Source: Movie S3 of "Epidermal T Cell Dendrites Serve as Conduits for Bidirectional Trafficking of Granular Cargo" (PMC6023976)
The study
The authors label intracellular granules of dendritic epidermal T cells (DETCs) in the ear skin of living, anaesthetised mice, and film them by confocal microscopy, with photobleaching, in unwounded skin.

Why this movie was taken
It is an example of a photobleaching experiment (FRAP) on a DETC in a healthy IL2p8-GFP mouse, in which GFP in the epidermis is found only in DETCs. The opening card shows the DETC label in blue and cholera toxin subunit B (CTB)-Alexa Fluor 555 in yellow. CTB binds the membrane lipid GM1; it was injected intradermally 11 days earlier and has been internalised into granules. White squares mark photobleached areas, including an apical dendrite end; arrows are the authors' marks. In depth-coded views, purple means apical layers, also marked by arrowheads. Stacks were generally taken every 10–30 s; the printed clock is in seconds and reads 4273 sec at the end (the related figure mentions 10 min of imaging, so segment timing is unsure). Scale bar 5 µm.

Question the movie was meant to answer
How does the CTB signal behave over time in the cell body and dendrites, inside and outside the bleached areas?

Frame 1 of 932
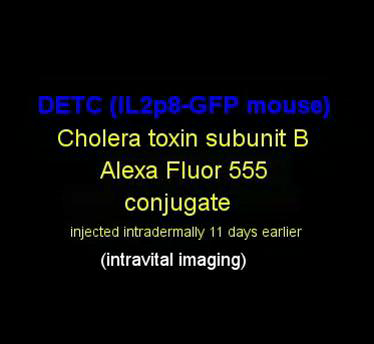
Dendritic epidermal T cells are γδ T cells that live among the keratinocytes, and the cell in this movie sits in unwounded mouse ear epidermis, where only DETCs carry the IL2p8-GFP label. Earlier work shows that such a cell stays largely in place and sends long dendrites toward the skin surface. Their ends are anchored at keratinocyte tight junctions, where T cell receptors cluster and signal even without injury, while other dendrites lie deeper and move more.

CTB binds GM1 in the plasma membrane and enters the cell by endocytosis. After 11 days, the remaining signal should report mainly internalised membrane in granules, probably late endosomal or lysosome-related compartments, although CTB alone cannot identify them.

Bleaching destroys the dye in one region without removing the granules. Any CTB signal that returns must therefore arrive from unbleached parts of the cell: granules carried along the cytoskeleton would bring it back as discrete spots, whereas exchange through continuous membrane would give a smoother refill. No return would mean the granules are held in place, or that no labelled ones are supplied. Comparing the apical end with the cell body asks whether traffic differs between them.

The movie has only named its labels so far; no cell is visible, so its resting state remains to be seen.

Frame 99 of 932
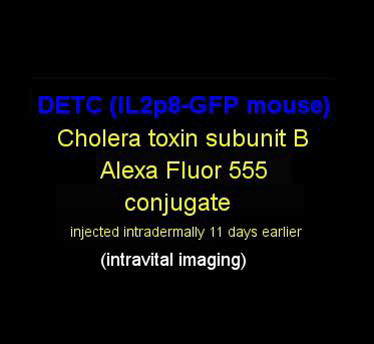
The DETC has still not come into view: the movie shows only its label card throughout this interval, so these frames say nothing about granule movement, dendrite behaviour or bleaching, and no time in the cell's life can be read from them.

When the cell appears, its two labels will answer different questions. GFP made by the DETC should fill its cytoplasm and report where the body and dendrites are, while CTB reports the membrane the cell took up. If CTB disappears from a dendrite whose GFP outline stays in place, the granules have lost their dye or moved away; if both shift together, the dendrite itself has probably moved or left the imaged depth. The 11-day gap also makes fresh uptake of injected CTB an unlikely source of any recovery, though reuse of label already inside the cell remains possible.

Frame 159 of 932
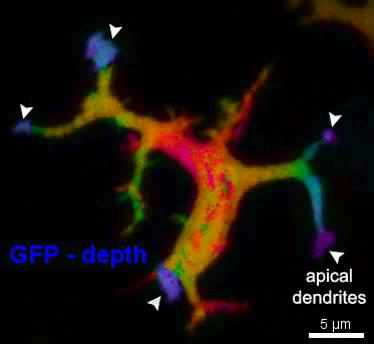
The DETC now appears as a polarised, branched cell: its body lies deeper in the epidermis, and five dendrite ends reach the apical layers. The depth-coded GFP shows several stalks climbing away from the body, with one on the right forking into two apical tips. Most tips are wider than the stalks feeding them, as expected if they flatten or anchor against keratinocytes; the tight-junction contacts known from other work are not labelled here. One apical end lies almost against the body, so its stalk probably rises steeply. The unmarked, often tapered processes stay deeper and may be the more exploratory set.

This layout makes the ends remote compartments, up to about 15 µm from the body across the skin plane. Microtubule motors typically move cargo at around 1 µm/s, so freely supplied granules could reach a bleached tip within minutes. CTB and movement over time are not shown yet.

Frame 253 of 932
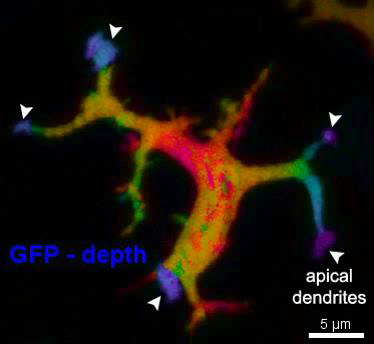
The DETC shows no change over this interval: the body, the five apical ends and even the finest side processes keep exactly the same outline. Deeper, thin processes of living DETCs usually shift within minutes, so this is most likely a single depth map held on screen, and it cannot be taken as evidence that the dendrites are stable.

The map does place the cell among its kind. GFP at the edge of the field, at about the depth of this cell's body, must belong to a second DETC, since no other epidermal cell carries the label; no contact between the two is visible. The speckles within the body should not be read as granules, because they mark small differences in which depth gave the strongest GFP signal. Where the cell keeps its CTB-labelled granules, and whether they move, is still unseen.

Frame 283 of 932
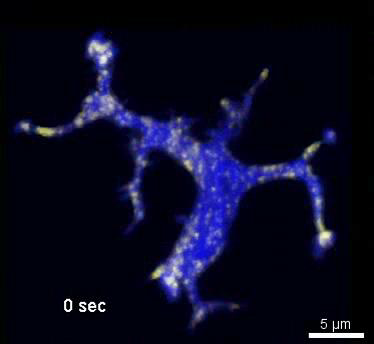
At the start of the clock, before any bleaching is visible, the DETC already holds CTB-labelled membrane along nearly its whole length, as fine spots in the body and stalks and as dense clusters in some dendrite ends. Three of the five apical ends are heavily loaded. The far left end is weaker, and the upper end of the right-hand fork has almost none, although its stalk is rich in CTB just below it. Loading therefore differs from tip to tip, perhaps with each contact's age or supply.

Deeper processes also carry CTB at some of their tips, so accumulation is not exclusive to apical ends. The middle of the body is comparatively sparse, probably because the nucleus occupies it and leaves granules a thin rim of cytoplasm. Eleven days after labelling, this uneven pattern suggests that granules are delivered to or retained at particular ends, but a single time point cannot separate the two.

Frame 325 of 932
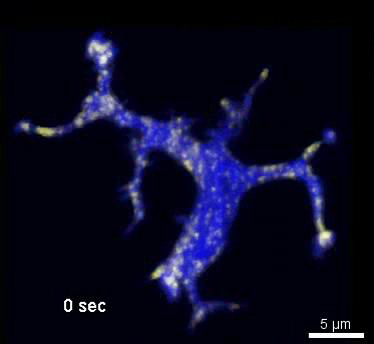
The DETC has not moved on in time: the clock still reads 0 sec, and every granule cluster and dendrite keeps its place, so this is the same pre-bleach state held on screen. It says nothing yet about whether the granules are mobile or anchored.

The held view does show how closely granules can pack within the dendrites. In the stretch just behind the far left end, and in the short stalk below the nearly empty upper tip of the right-hand fork, CTB dominates over the cytoplasmic GFP. Granules there probably fill much of a very narrow process and leave little room for cytosol, although thin processes also give weak GFP simply because of their small volume. Such a packed stretch could be a queue of cargo heading for the tip or a store held short of it; only movement after time zero can tell these apart.

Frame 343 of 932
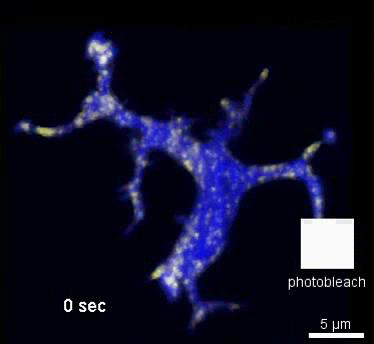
The DETC is about to have one of its most heavily loaded apical ends, the lower tip of the right-hand fork, stripped of CTB fluorescence. The bleach mark covers the dense granule cluster and the bright last stretch of stalk behind it. The rest of the cell is unchanged and the clock still reads 0 sec, so this frame shows where the bleach was aimed, not yet what it did.

This tip is a good test of supply, because its only visible link to the body is one thin stalk. About 4–5 µm of that stalk, still dotted with CTB granules, lies outside the mark on the tip's side of the fork. If motors carry those granules outward, discrete spots should enter the dark tip soon; if they are tethered, it should stay dark beside a labelled stalk. The unbleached sister branch serves as an internal comparison for dye lost through imaging alone.

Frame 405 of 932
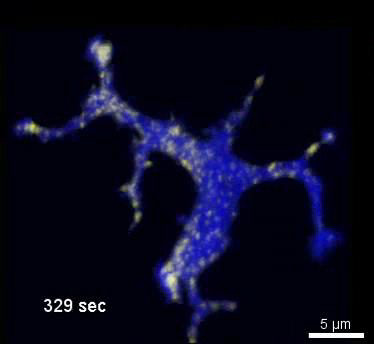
By 329 s, the DETC's bleached apical end has lost nearly all its CTB signal, while its GFP-filled, flared foot stays in place: the dye was destroyed and the contact did not withdraw. Other loaded ends remain bright, so general fading cannot explain the loss, and no clear CTB spot has refilled the tip.

The stalk leading to it has also lost most of its spots, although it lay outside the mark. Its granules may have moved back toward the fork or into the tip while bleaching continued, or stray laser light may have bleached them; the supply I expected there is therefore largely missing.

Elsewhere granules do move. At the far left end, the packed CTB stretch has shifted about 1.3 µm into the tip, supporting a queue heading outward, whereas the store below the upper fork tip has stayed put. Apical ends hold position while deeper processes remodel: one upper side branch is gone and a lower process has lengthened, carrying CTB at its end.

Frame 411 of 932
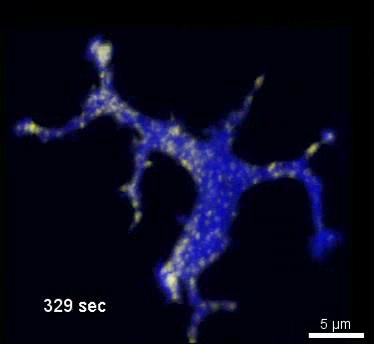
The DETC does not move on in this interval: the clock stays at 329 sec and every granule cluster and process keeps its place. This is one held time point, so the dark tip's lack of change here is not further evidence against recovery.

The held view does show where a refill would have to come from. The whole bleached branch, from its flared foot back almost to the fork, is now nearly free of CTB, while the shared stem on the body side of the fork still carries distinct granules and the sister branch keeps its dense store. The nearest sizeable supply therefore lies roughly 7–8 µm from the foot, a distance steady motor transport could cover in well under a minute. If these granules stay in the stem once the clock runs again, limited entry into the branch or local tethering would be likelier than distance as the reason the tip stays dark.

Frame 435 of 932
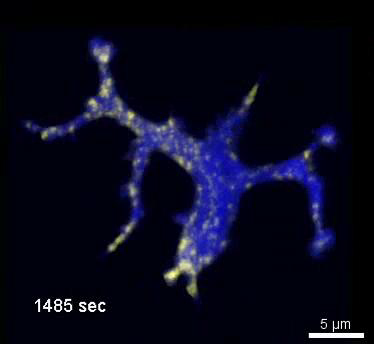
The DETC is now returning CTB to its bleached branch: separate spots line the stalk that was almost empty at 329 s, and the foot, still in place, has regained about a third of the average signal it lost. Discrete spots favour arrival of unbleached granules over smooth membrane exchange. The shared stem, now slightly poorer in CTB, is a possible source. The 19 minutes since 329 s were not shown, so the first granules may have arrived at any time in between; partial refill could mean slow entry, or brisk exchange that leaves many bleached granules in place.

Granules probably also move backward. The sister branch's store lies almost 1 µm nearer the fork, and the far left cluster sits behind its narrowed tip, so my outward-only queue was too simple. Lysosomes in other cells travel both ways on microtubules (PMC9452499), although single granules cannot be followed across this gap.

Deeper processes remodel more. The forked process below the body has shortened to a CTB-rich stub, while the lower left one has extended about 3 µm with granules near its end. The apical end beside the body has narrowed and the upper fork tip has widened, so apical ends are not uniformly fixed.

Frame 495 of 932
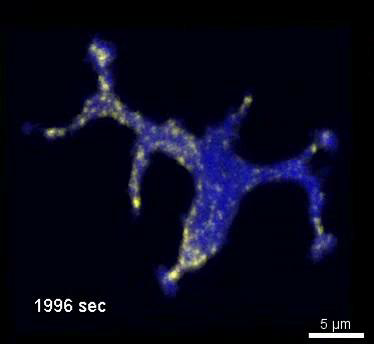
The DETC keeps supplying its bleached branch, and some granules already enter the foot. Single CTB spots appear inside it at 1733 and 1896–1956 s, and its average signal climbs steadily. The brightest cluster nevertheless gathers in the last stretch of stalk from 1956 s. That stretch was also brighter than most of the foot before bleaching, so the cluster may be its usual stock and not a queue held at a gate. In the sister branch, the store near the fork broke up, moved outward and by 1996 s had re-formed just below the tip, whose own CTB did not increase; this supports bidirectional traffic. At the far left end, the cluster has drawn back further, leaving a GFP-labelled tip almost without CTB.

Granules also move with the remodelling dendrites. The lower left process has retracted about 4 µm, mostly after 1733 s, compacting its CTB into a bright spot near the tip. Below the body, the stub of the forked deep process has been withdrawn by 1916 s, while the apical end beside it has spread again into a GFP-rich foot, with its granules held at the neck. Probably actin-driven spreading advances the cytoplasm first and cargo follows later, if at all.

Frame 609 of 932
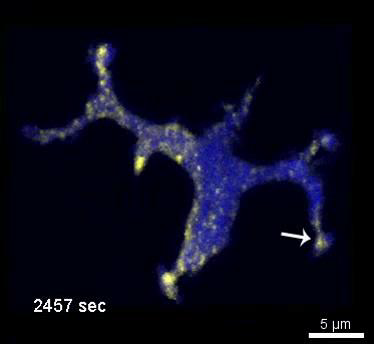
The DETC continues to stock its bleached apical foot, now in a clear step. A CTB cluster dwelt at the end of the stalk until about 2276 s while single spots came and went in the foot, for example at 2056–2096 s. Between 2276 and 2336 s the stalk dimmed and a dense cluster appeared about 1.4 µm further on, in the base of the foot, where the authors' arrow now points. Entry is therefore repeated and uneven, not a single late event. The foot has regained most of its original average CTB, but its brightest cluster is still dimmer. It also became smaller, which concentrates the cargo and may have helped bring it in.

The body-side apical foot shows cytoplasm spreading first: granules held at its neck have since entered. At the far left end, the compact cluster has dispersed along the process, with some CTB moving back toward the tip.

The lower left process retracted another 3.6 µm or so, yet its granules stayed packed at the tip instead of escaping into the body, probably because they are retained there. The process above the body instead lengthened by about 2 µm and thinned, and its bright tip cluster dispersed. Clustering therefore does not simply follow growth.

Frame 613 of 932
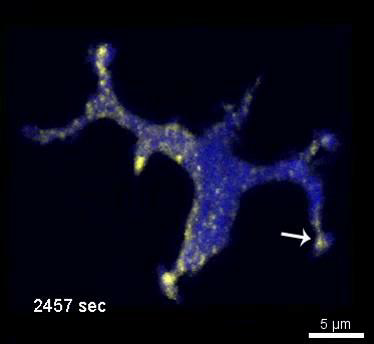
The DETC does not move on here: the clock stays at 2457 sec and every granule and process keeps its place, so this held time point neither strengthens nor weakens the evidence for repeated, uneven entry into the bleached foot.

The held view does show how uneven the remaining supply is. The left arm and the rim of the body still carry abundant CTB, but the shared stem feeding the bleached branch holds only scattered, faint spots. Further refilling may therefore be limited by how many labelled granules reach the stem, as well as by entry at the foot. Bleached granules also remain invisible: if many stayed in the foot, it could be fully stocked while looking only partly refilled, because CTB now reports only newly arrived, unbleached membrane. The returning signal is thus a measure of exchange, not of the foot's total granule content.

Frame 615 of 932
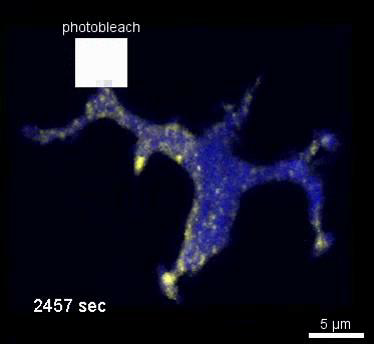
The DETC itself has not changed, with the clock still at 2457 sec, but a second end is about to lose its CTB fluorescence: the upper tip of the left arm, probably one of the heavily loaded apical ends. The bleach mark covers its bright terminal cluster and the string of granules along its stalk, so this frame shows the target and not yet the result.

This end separates two explanations left open by the first. There, the nearest sizeable supply was 7–8 µm away and sparse; here a broad branch point full of CTB granules lies just below the mark, roughly 4–5 µm from the tip cluster. If supply was limiting, this tip should refill sooner and more fully. If it stays dark beside that store, limited entry or local tethering becomes likelier, provided stray bleaching spares the branch point. The neighbouring far left process is a comparison sharing the same arm.

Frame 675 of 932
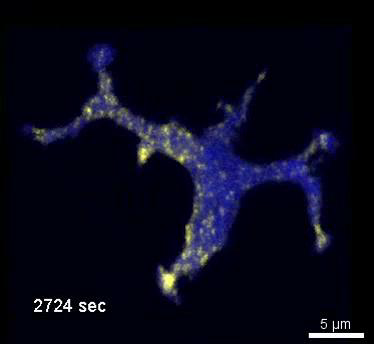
The DETC's second bleached apical end has lost its dense CTB cluster, while its rounded, GFP-filled foot remains, so the dye was destroyed without the end withdrawing. The branch point below kept its granules. Spots also line the lower stalk, including about 1.5 µm inside the marked area. They have probably moved in since bleaching, although incomplete bleaching there cannot be excluded without an earlier view.

CTB drops sharply at the neck of the foot, though a faint signal remains beyond it. A well-stocked supply lies only a few micrometres away, so shortage is an unlikely reason for this edge; slow entry, local retention or simply too little time remain possible, since less than 267 s have passed.

The first bleached foot has contracted by about a third while keeping its CTB, so its refill now looks denser without proof of new arrivals. Elsewhere, granules keep redistributing. CTB has gathered nearer the far left tip as the process behind it cleared, and the body-side apical foot has compacted its granules into one bright mass. The lower left process retracted slightly further, still carrying its cluster.

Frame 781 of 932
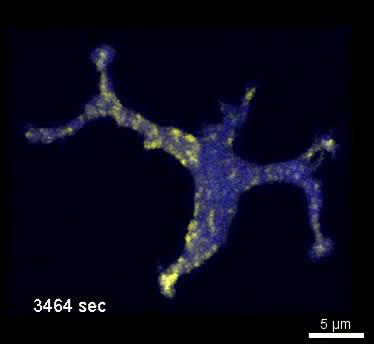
The DETC has now restocked its second bleached apical end in part. Signal in the foot begins to rise by about 2904 s, discrete spots are inside by 3104 s, and a column runs from neck to foot centre by 3464 s. About a third of the lost average had returned by 2984 s, within 530 s of the mark, and it changed little afterwards. The neck is therefore no lasting barrier. The first end had regained a similar share by 1485 s, but its refill began unseen, so the two speeds cannot be compared and a supply effect is not shown.

At the first bleached end, the foot has flared again while its compact CTB cluster spread into it and back along the stalk. The neighbouring fork tip has about doubled its CTB. From about 2844 s a second thin process carrying CTB spots shows clearly beside that branch, rising from the fork, so the cell remodels next to an established apical end.

The lower left process has almost merged into its arm, and its packed granules are spreading along the margin, so their retention was temporary. The process above the body withdrew about 2 µm, and a CTB cluster reformed at its tip, suggesting that retraction helps gather granules.

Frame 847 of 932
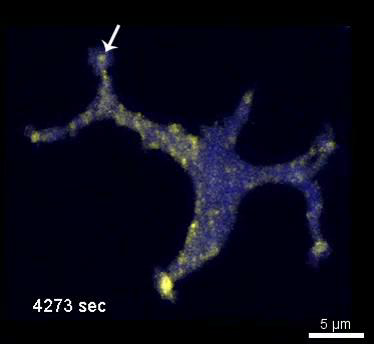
The DETC keeps both bleached apical ends supplied, but refill does not simply build up. In the second end, a bright spot sat in the neck and lower foot until 3624 s. After a gap in the clock to 4053 s, CTB gathered at the foot's edge by 4133 s, dispersed by 4173 s, and formed a compact spot again by 4253–4273 s, where the authors' arrow points. About half an hour after the bleach its CTB is well below the original cluster yet changing little on average, so arrival and departure may be near balance, with unseen bleached granules sharing the space.

The first end gained more: its diffuse signal condensed into a denser patch, although CTB in the cell as a whole became dimmer across the gap, perhaps from repeated imaging or changed acquisition. Local gathering is therefore a better explanation than brighter detection.

The body-side apical foot also holds its granules in one dense mass. The second process beside the upper fork tip has thickened into a strand parallel to the first. The lower left process is now just a bump on its arm, whereas the process above the body persists, with CTB at its tip, after losing its small side branch. Both bleached contacts remain in place while their cargo turns over.

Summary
This DETC keeps long-lived dendrite ends in place while moving internalised, CTB-labelled membrane between its body and processes. At 0 s, granules lined the body and stalks and clustered densely in some apical ends. By 329 s the first bleached end, on the right-hand fork, was dark, but its GFP-filled foot remained. By 1485 s discrete spots lined the stalk and about a third of the foot's lost average signal had returned. Single spots then came and went in the foot, and a larger cluster moved from the stalk's end into its base at about 2276–2336 s.

A second end, on the left arm, was marked for bleaching at 2457 s. Its foot began to regain signal by about 2904 s, held clear spots by 3104 s and a column by 3464 s. At 4273 s neither foot had its original dense cluster; the first came closer. Meanwhile the lower left and lower forked processes disappeared, the process above the body shortened and regrew, and a second CTB-carrying process appeared beside the unbleached fork tip. The body-side apical end narrowed, spread again and finished with one of the cell's densest granule masses.

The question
The movie answers partly. In bleached dendrite ends, CTB was lost (frames 411 and 675), then returned incompletely as spots (frames 435–613 and 675–847), so granules there are exchanged, probably by transport along the stalks. Unbleached ends also gained, lost and regrouped CTB, so movement is not just a response to bleaching. The body kept many granules, mostly along its margins, but was not visibly bleached, and single granules could not be followed; its exchange rate is therefore unknown. Gaps on the clock (329–1485, 2457–2724 and 3624–4053 s), stray bleaching of the first stalk, dimming after 3624 s and uncertain timing prevent reliable rates. This is one cell. In the study's film of labelled dermal cells, a bleached dendrite end stayed almost dark for 10 min, so visible refill is not guaranteed in every CTB-labelled cell.

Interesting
1. Granules gathered beneath both bleached feet, yet spots kept entering and the foot's average rose meanwhile. The neck may slow cargo, for example where microtubules give way to actin, but the first stalk's end was also bright before bleaching, so a gate is a guess. Test: label microtubules and actin, film every second, and perturb each.

2. The end with the poorer nearby supply refilled more fully. The first foot recovered roughly two thirds of its lost total signal by 2457 s, about 35 minutes after it was first seen dark; the second, beside a full branch point, recovered only about a quarter by 4253 s, 30 minutes after its mark. Local retention or turnover may therefore matter more than nearby stock, though shape changes and unequal bleaching could also explain it. Confidence is low with two ends. Test: bleach many ends, relate recovery to nearby granule number, and trace sources with photoconvertible granules.

3. The retracting lower left process kept its granules packed at its tip (2457 s), then released them as it merged into the arm, while apical feet persisted. Retraction may gather cargo and return it to the cell. The sequence is clear, the function speculative. Test: track granules through many retractions, with a lysosomal marker and actomyosin inhibition.

